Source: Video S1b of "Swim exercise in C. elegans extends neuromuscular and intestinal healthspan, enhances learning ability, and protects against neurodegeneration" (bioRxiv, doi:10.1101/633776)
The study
The authors give C. elegans repeated 90 min swim sessions in M9 buffer during the first four days of adulthood and compare their later health with that of non-exercised controls.

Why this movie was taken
To separate the effect of swimming from that of simply being in liquid, they built microfluidic chambers filled with M9 buffer that differ in height. This movie shows the control chamber, with a small height intended to confine the worms; a companion movie (Video S1a) shows the tall exercise chamber (about 300 µm). The animals are wild type (N2) on adult day 2; the methods give a height of 30 µm for control animals of this age. Single greyscale view through a macro zoom lens, no fluorescent marker. The worms are the dark, slender bodies. A "7" is visible at upper left; its meaning is not stated. Recorded at 20 frames per second; the file seems to contain repeated frames, so its playback speed is uncertain. No clock or scale bar.

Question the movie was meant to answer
How do the worms move, if at all, in a liquid-filled chamber of this height?

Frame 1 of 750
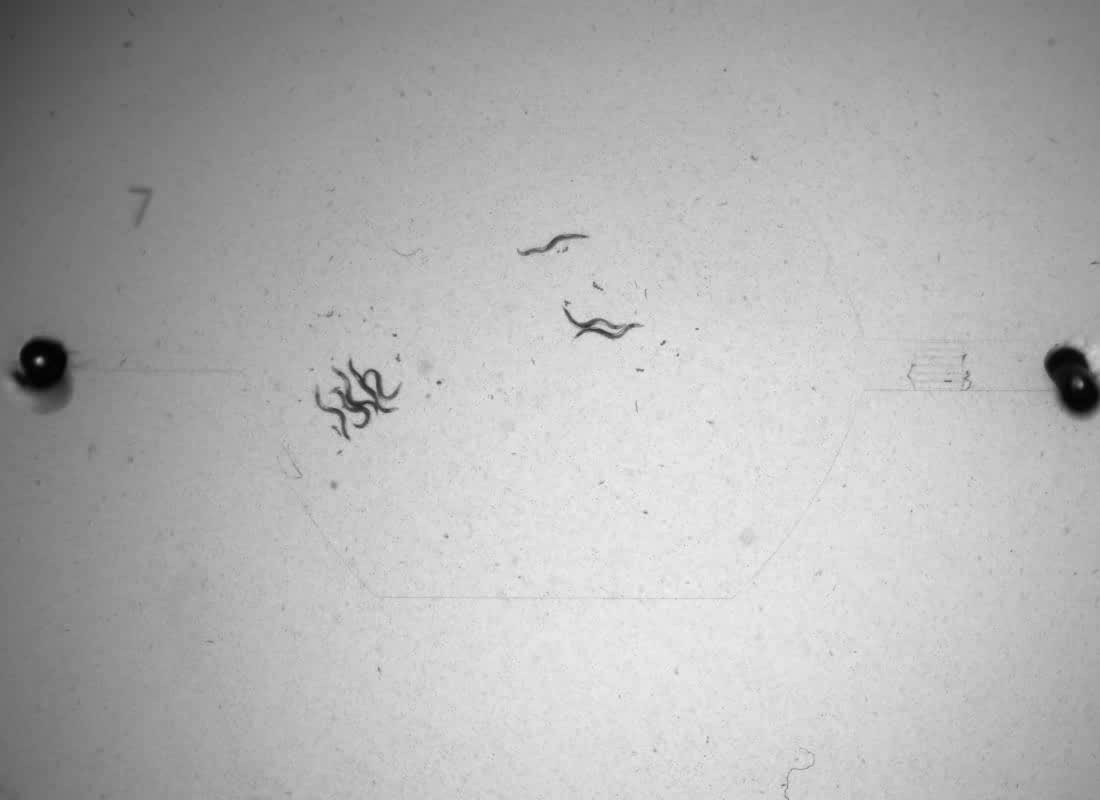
Each worm moves by bending a pressurised, cuticle-wrapped tube. Four strips of body-wall muscle run along it, and excitatory cholinergic motor neurons contract one side while GABAergic neurons relax the opposite side. Stretch feedback helps pass each bend along the body, and the resistance of the surroundings shapes the gait. In other work, worms in free liquid thrash with fast, long-wavelength, C-shaped bends at roughly 2 Hz, whereas on agar they crawl with slower S-shaped waves.

This chamber keeps the M9 but removes the room. A day-2 adult is typically some 60 µm or more in diameter, so a 30 µm gap should press on its body from above and below, adding wall friction and perhaps stimulating touch neurons. The test is whether that load stops the muscles from driving a swim, or lets the worms crawl between the walls.

At the start, roughly half a dozen worms lie tangled in one group, with two side by side and one alone farther off. Most hold S-shaped or shallow sinuous postures, though one in the group is more tightly bent. These shapes suit confined or crawling animals better than C-shaped thrashers, but a single frame cannot tell a held posture from a travelling wave.

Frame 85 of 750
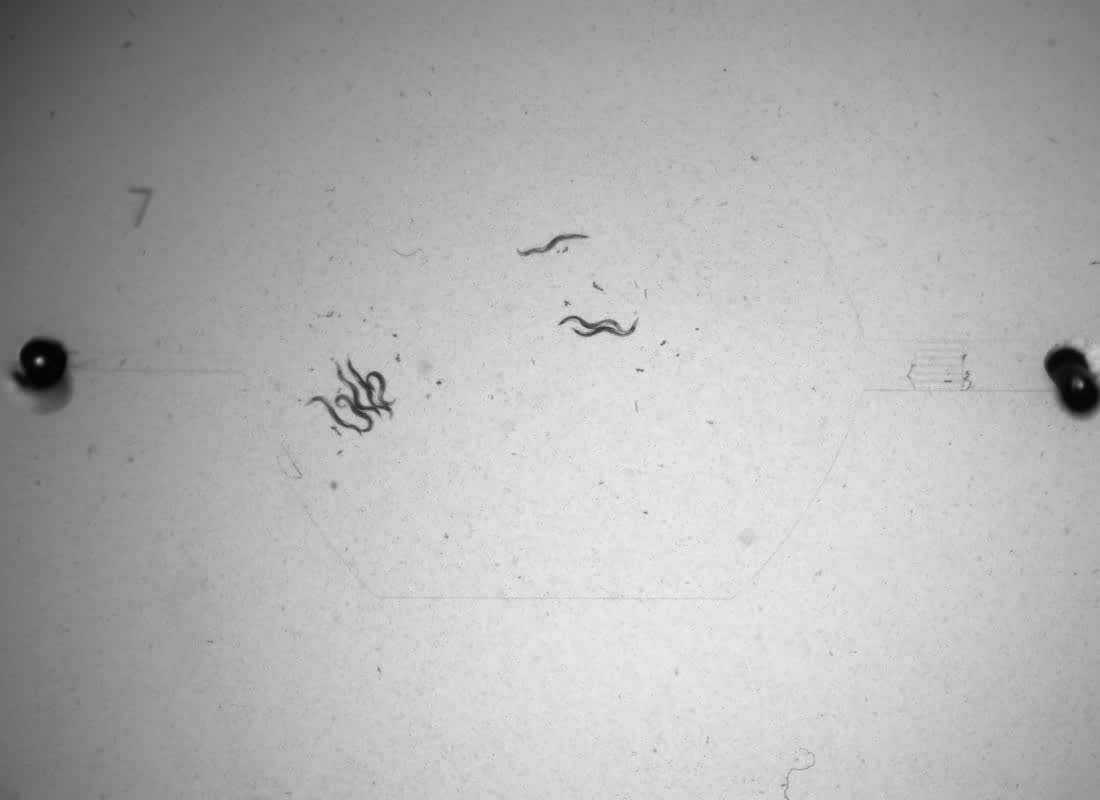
The active worms send slow bending waves down their bodies, so the shallow chamber has not paralysed them. In the side-by-side pair, the lower worm's trough starts behind its paler end, slides past mid-body around frame 43 and reaches the darker, pointed end by frame 85, while a new bend forms behind it; the upper worm's arch slides the same way. The paler end carries a dark band and is probably the head, since the pharynx lacks the gut's dark granules, so these look like head-to-tail waves of forward crawling. Contraction probably passes along one side while the other side takes over behind it, yet neither worm advances.

In the group, the outermost worm swings its paler end from upturned to outward and its next bend follows. The tightly bent worm keeps its hook, but its outer end swings inward, so it is not still. Only the lone worm holds its posture; it may be quiescent or tightly wedged.

The waves are far slower than thrashing. Wall friction could slow them, but reduced motor drive could look similar.

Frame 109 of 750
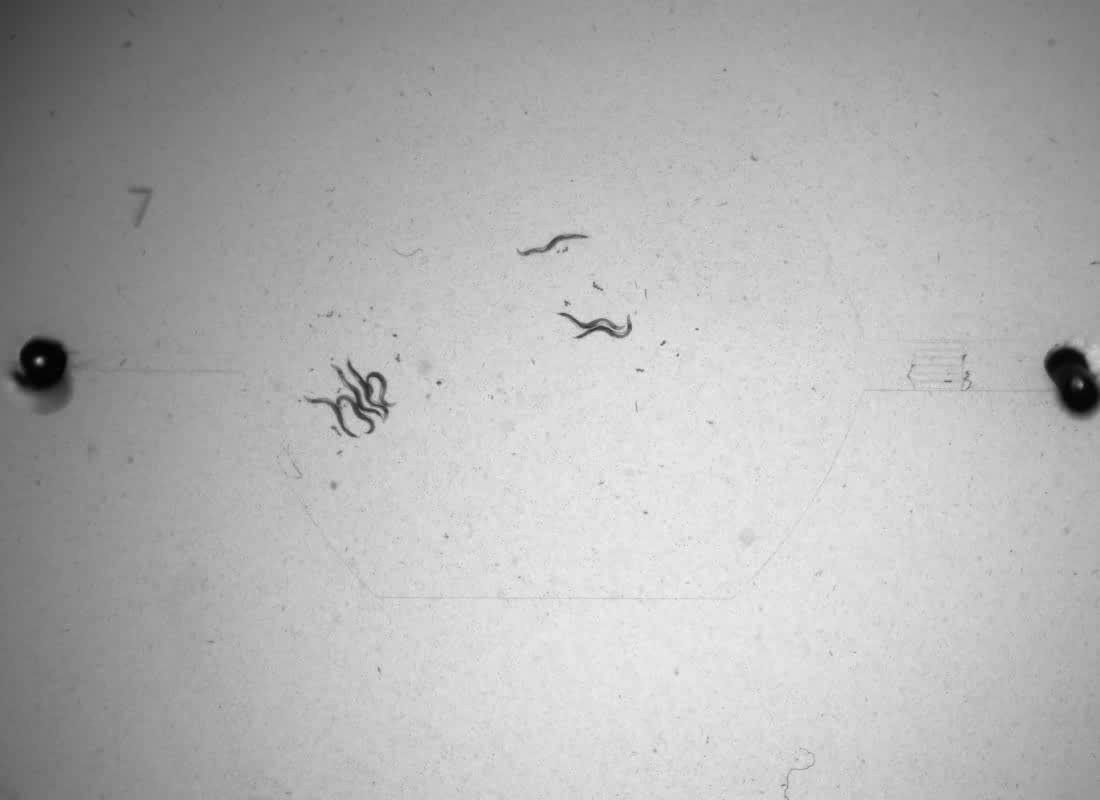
The active worms continue to crawl in place. In the pair, the upper worm's probable tail, drooping before, swings to the opposite side as the bend ahead of it arrives, while the lower worm's probable head draws inward into a steep hook. The lower worm's last trough runs out at its tail and an arch takes its place. The pair gains almost no ground.

In the group, the outermost worm's head end straightens and reaches slightly outward, and its tail end sweeps round until it meets a neighbour's tail, the two together outlining a U. Each change builds steadily in one direction. In the companion tall chamber, a full swimming cycle takes about 20 frames of the file, so a swimmer would have completed more than one cycle in these 24 frames; no worm here does. Probably the muscles still alternate between sides but against wall friction; weaker motor drive remains possible.

The hooked worm shifts only a little and the lone worm not at all, so activity differs among animals sharing this chamber. That may reflect local contact or behavioural state.

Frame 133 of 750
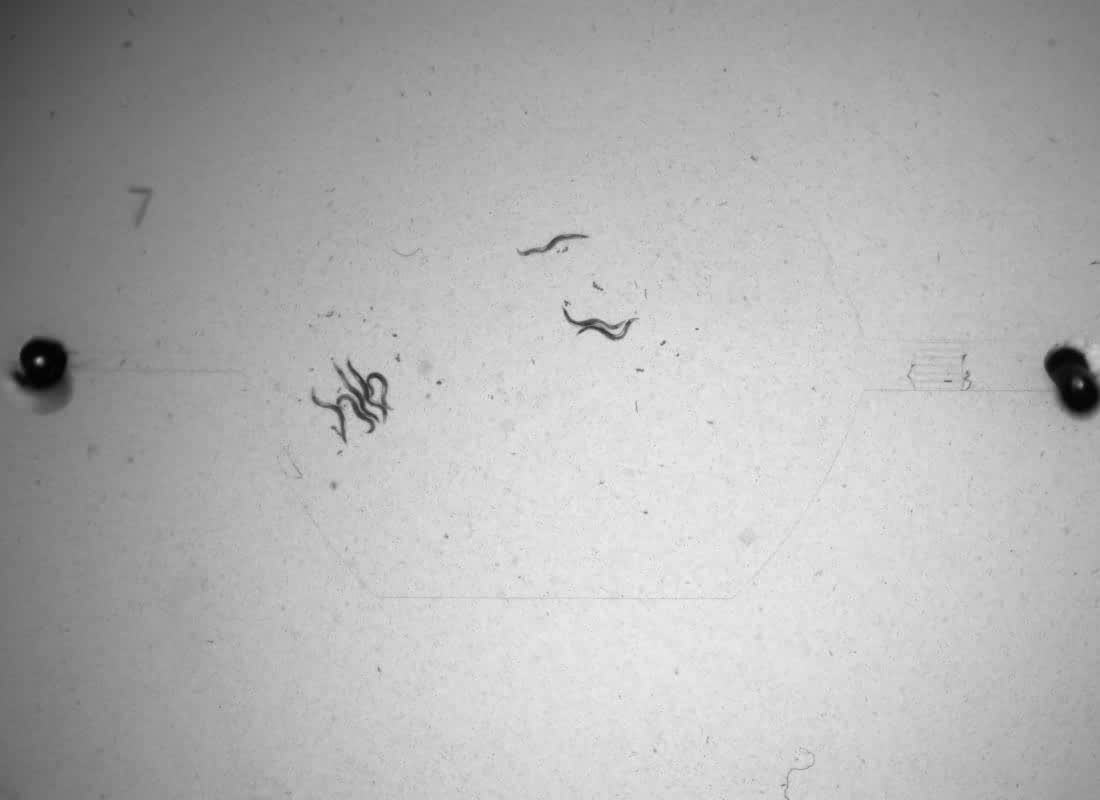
The waves in the pair reach the tails while new bends start at the heads, so this is propagation along the body and not head-swinging alone. The upper worm's tail curls from a shallow slope to a steep upward bend as the wave ahead of it arrives. The lower worm's hooked head opens and its tip flares outward, and the next trough takes shape just behind it. The pair barely advances. Contraction is probably passing backward along alternating sides, with the bends slipping against the walls and little of the wave turned into thrust.

In the group, the outermost worm's extended head end draws back and curls upward, so its reach gave no lasting progress within this swing. Its tail separates from the neighbouring tail it was touching and straightens. The hooked worm keeps its hook, but its pointed end begins to part from a neighbour inside the bend. The lone worm still holds its shape. This continued reshaping argues against immobilisation of the active animals, but none thrashes.

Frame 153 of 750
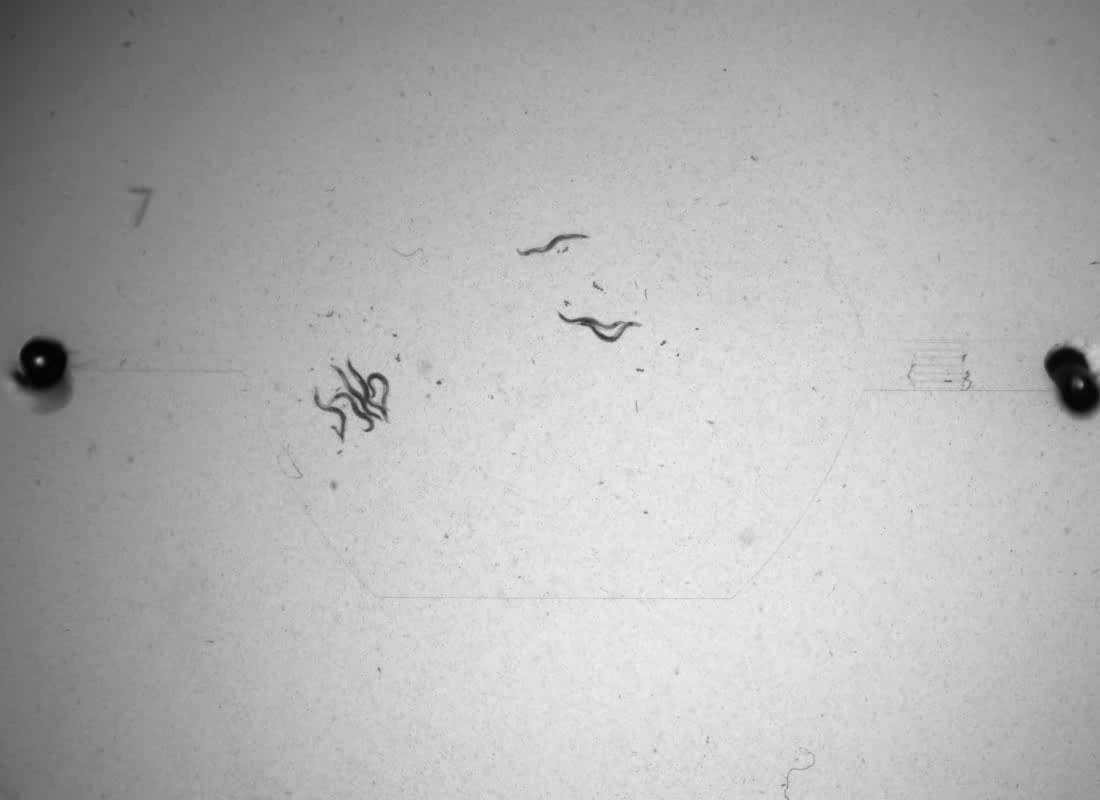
The next wave now sets off along the lower worm of the pair. Its trough deepens and slides from behind the head toward mid-body, while the head in front of it levels out, so the bend is handed backward and not held in place. The upper worm's upturned tail levels at the same time. The pair therefore spans slightly more length by uncurling at both ends, not by moving forward. Muscle on the shortened side is probably relaxing as the opposite side takes over, with wall contact slowing the swing. Elastic recoil of the pressurised body and cuticle could contribute.

In the group, the outermost worm curls its head end further and the adjoining limb rounds into an S, one continuous body bending in sequence. The hooked worm's pointed end stands clear inside the hook and its outer limb hangs straighter. The lone worm remains unchanged.

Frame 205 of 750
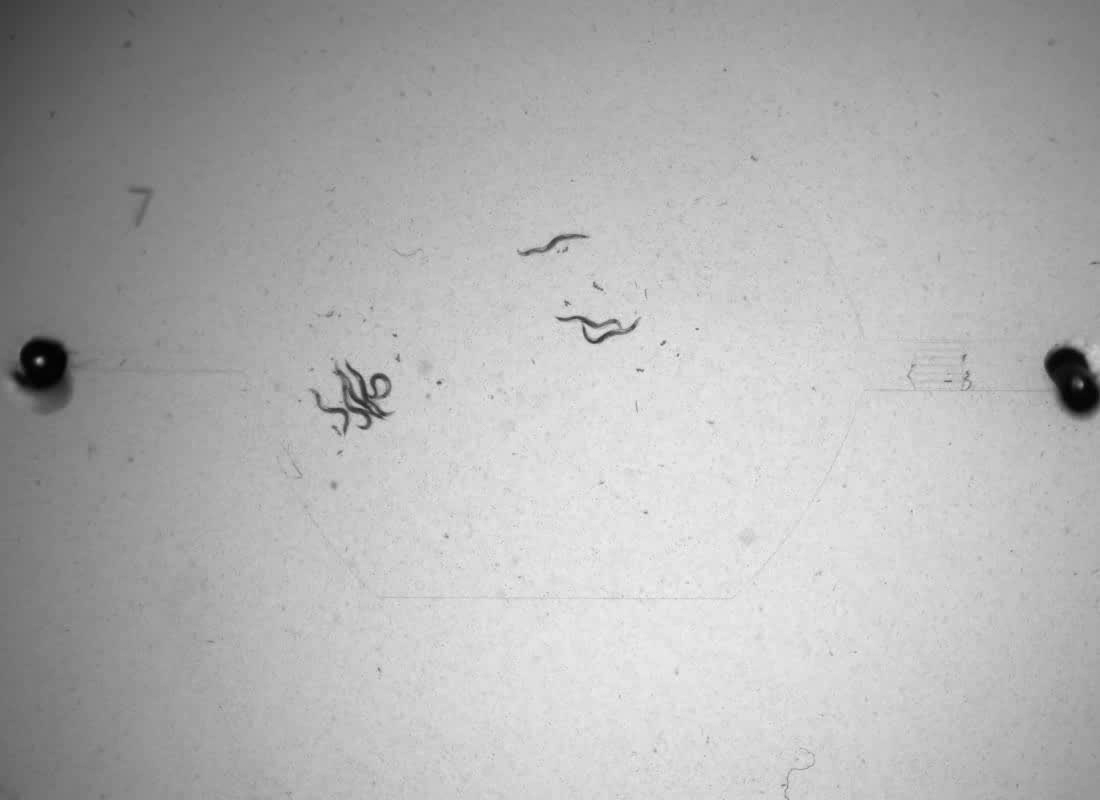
Two entangled worms now make large bends, so tangling does not lock them. The hooked worm's outer limb, which has been sweeping inward since the start, closes the hook into a nearly complete loop until its paler end meets its own body. Muscle on the inside of the curve is probably shortening further while the opposite side lengthens. A neighbour, whose paler end lay curled beside the outermost worm, sweeps that end across to lie along the other bodies of the cluster.

In the pair, the lower worm's trough passes mid-body near frame 189 and deepens as it nears the tail, opening a gap between the bodies. The previous trough passed there near frame 43, so one cycle took nominally about 7 s. The upper worm follows its own, slower rhythm. The outermost worm of the group straightens its head end outward while its tail draws in.

All these bends build slowly, with no thrashing cycle, which still fits muscles working against wall friction. The lone worm remains essentially unchanged.

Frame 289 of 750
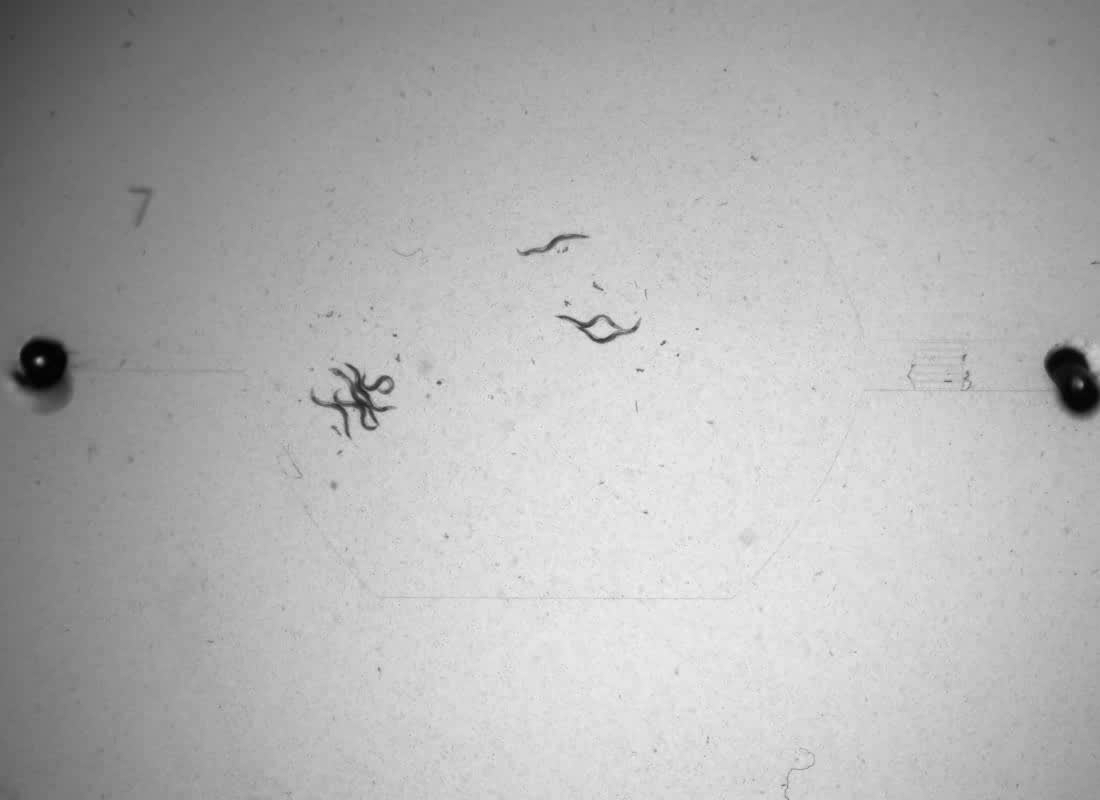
The lower worm of the pair completes a full bending cycle, so the confined muscles alternate contraction between sides along the whole body. Its first trough runs out at the tail by about frame 245, leaving the body nearly straight behind the head. A second trough arrives from the head side and passes mid-body near frame 287, while the upper worm's arch bulges the other way, leaving an eye-shaped space. Successive troughs are about 100 frames apart, nominally 5 s, against about 20 frames per swimming cycle in the companion tall chamber. The pair does not advance. A no-slip crawler on agar, guided by its groove, gains about one wavelength per cycle (PMC2430527); between smooth walls these waves probably slip.

In the group, the outermost worm curls its head down, straightens it and curls it up again, nearly a full cycle. The loop stays closed, and a dark pointed end, probably that worm's tail, emerges on the cluster side. Crossing bodies could impede one another, but not every individual can be traced. The lone worm stays unchanged.

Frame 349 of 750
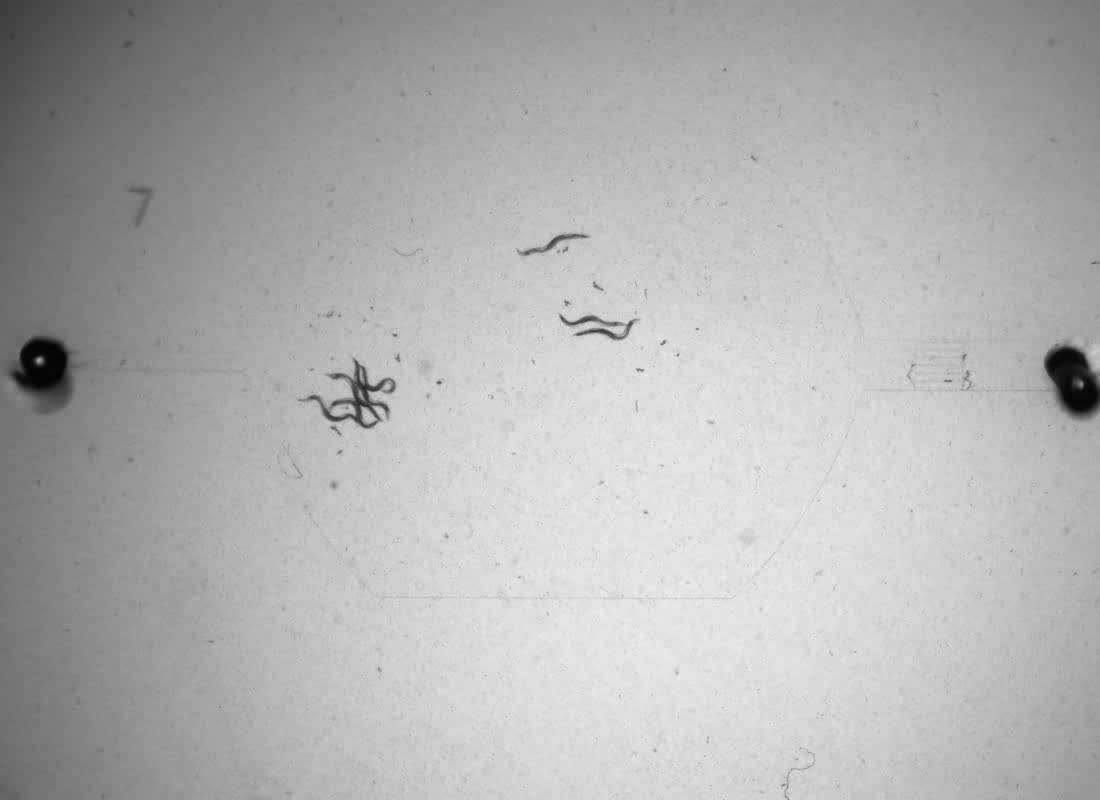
The two side-by-side worms now bend almost in parallel, while still going nowhere. The lower worm's trough runs backward into its tail and flattens, a shallow arch takes over at mid-body and the eye-shaped space closes; its head sweeps steeply up and begins the next trough. The upper worm's arch also moves tailward, but more slowly, so the lower worm has caught up with its neighbour's phase. In other work, crowded nematodes fall into step because bodies bending out of phase collide. Contact could act similarly here, but two unequal rhythms would also line up from time to time by chance.

In the group, the outermost worm bends its head over and reaches farther outward by about a seventh of a body length, forming a longer S, and a neighbour's paler end straightens alongside it. This could be the start of crawling out, or another reach like the earlier one that reversed. In the looped worm, the loop shifts toward the paler end, the direction expected for a reversing wave. The lone worm is unchanged. Over a nominal 3 s there is again no thrashing.

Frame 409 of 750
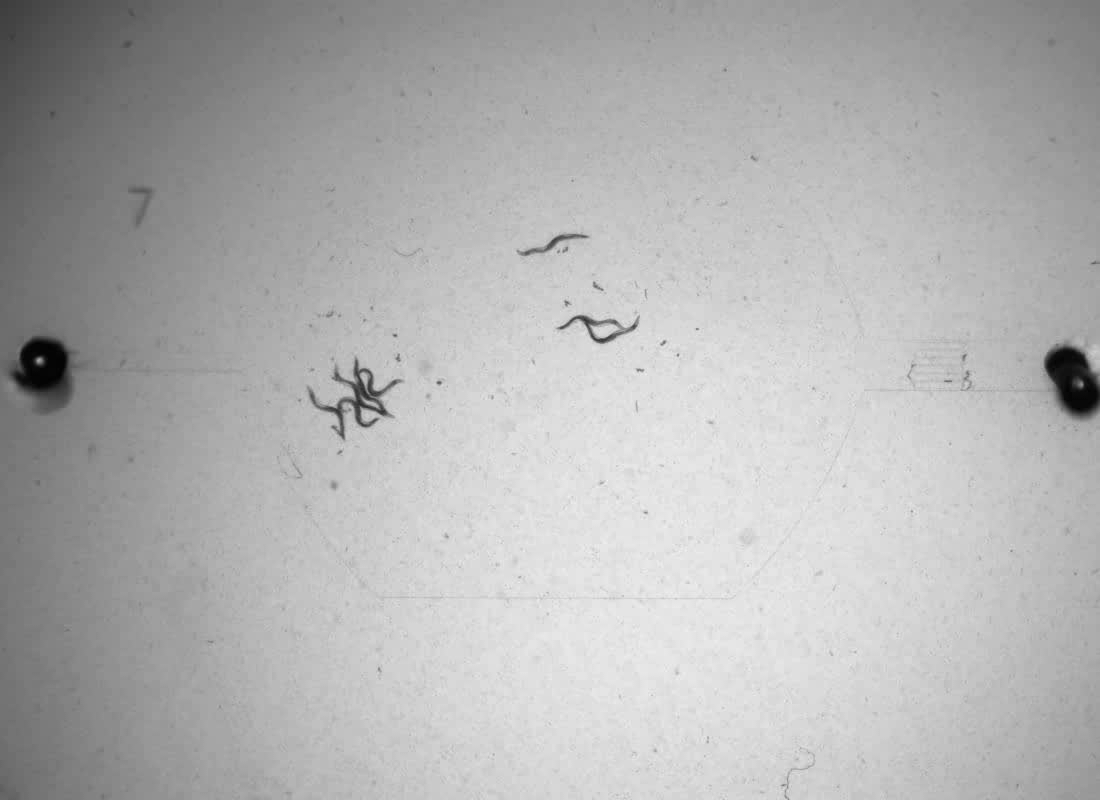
The looped worm now reverses its longest-held bend: its loop loosens at the paler end, then straightens into an end pointing away from the group, while its pointed end curls the other way inside the cluster. Inner-side muscle has probably relaxed while the opposite side shortens, perhaps helped by elastic recoil, so neither the walls nor its neighbours had locked it in place.

In the pair, a third trough passes down the lower worm and the eye-shaped space reopens, so the parallel bending did not last, which weakens the case for contact-driven synchrony. Mid-body troughs near frames 189, 287 and 409 give a nominal period of 5 to 6 s, about five to six times slower than swimming in the companion chamber. The pair still does not travel.

The group's outermost worm draws its extended head back and curls it upward, so that reach was mostly undone. It withdraws slightly less far than in the two previous cycles, which may mean a very slow net crawl. The lone worm remains unchanged.

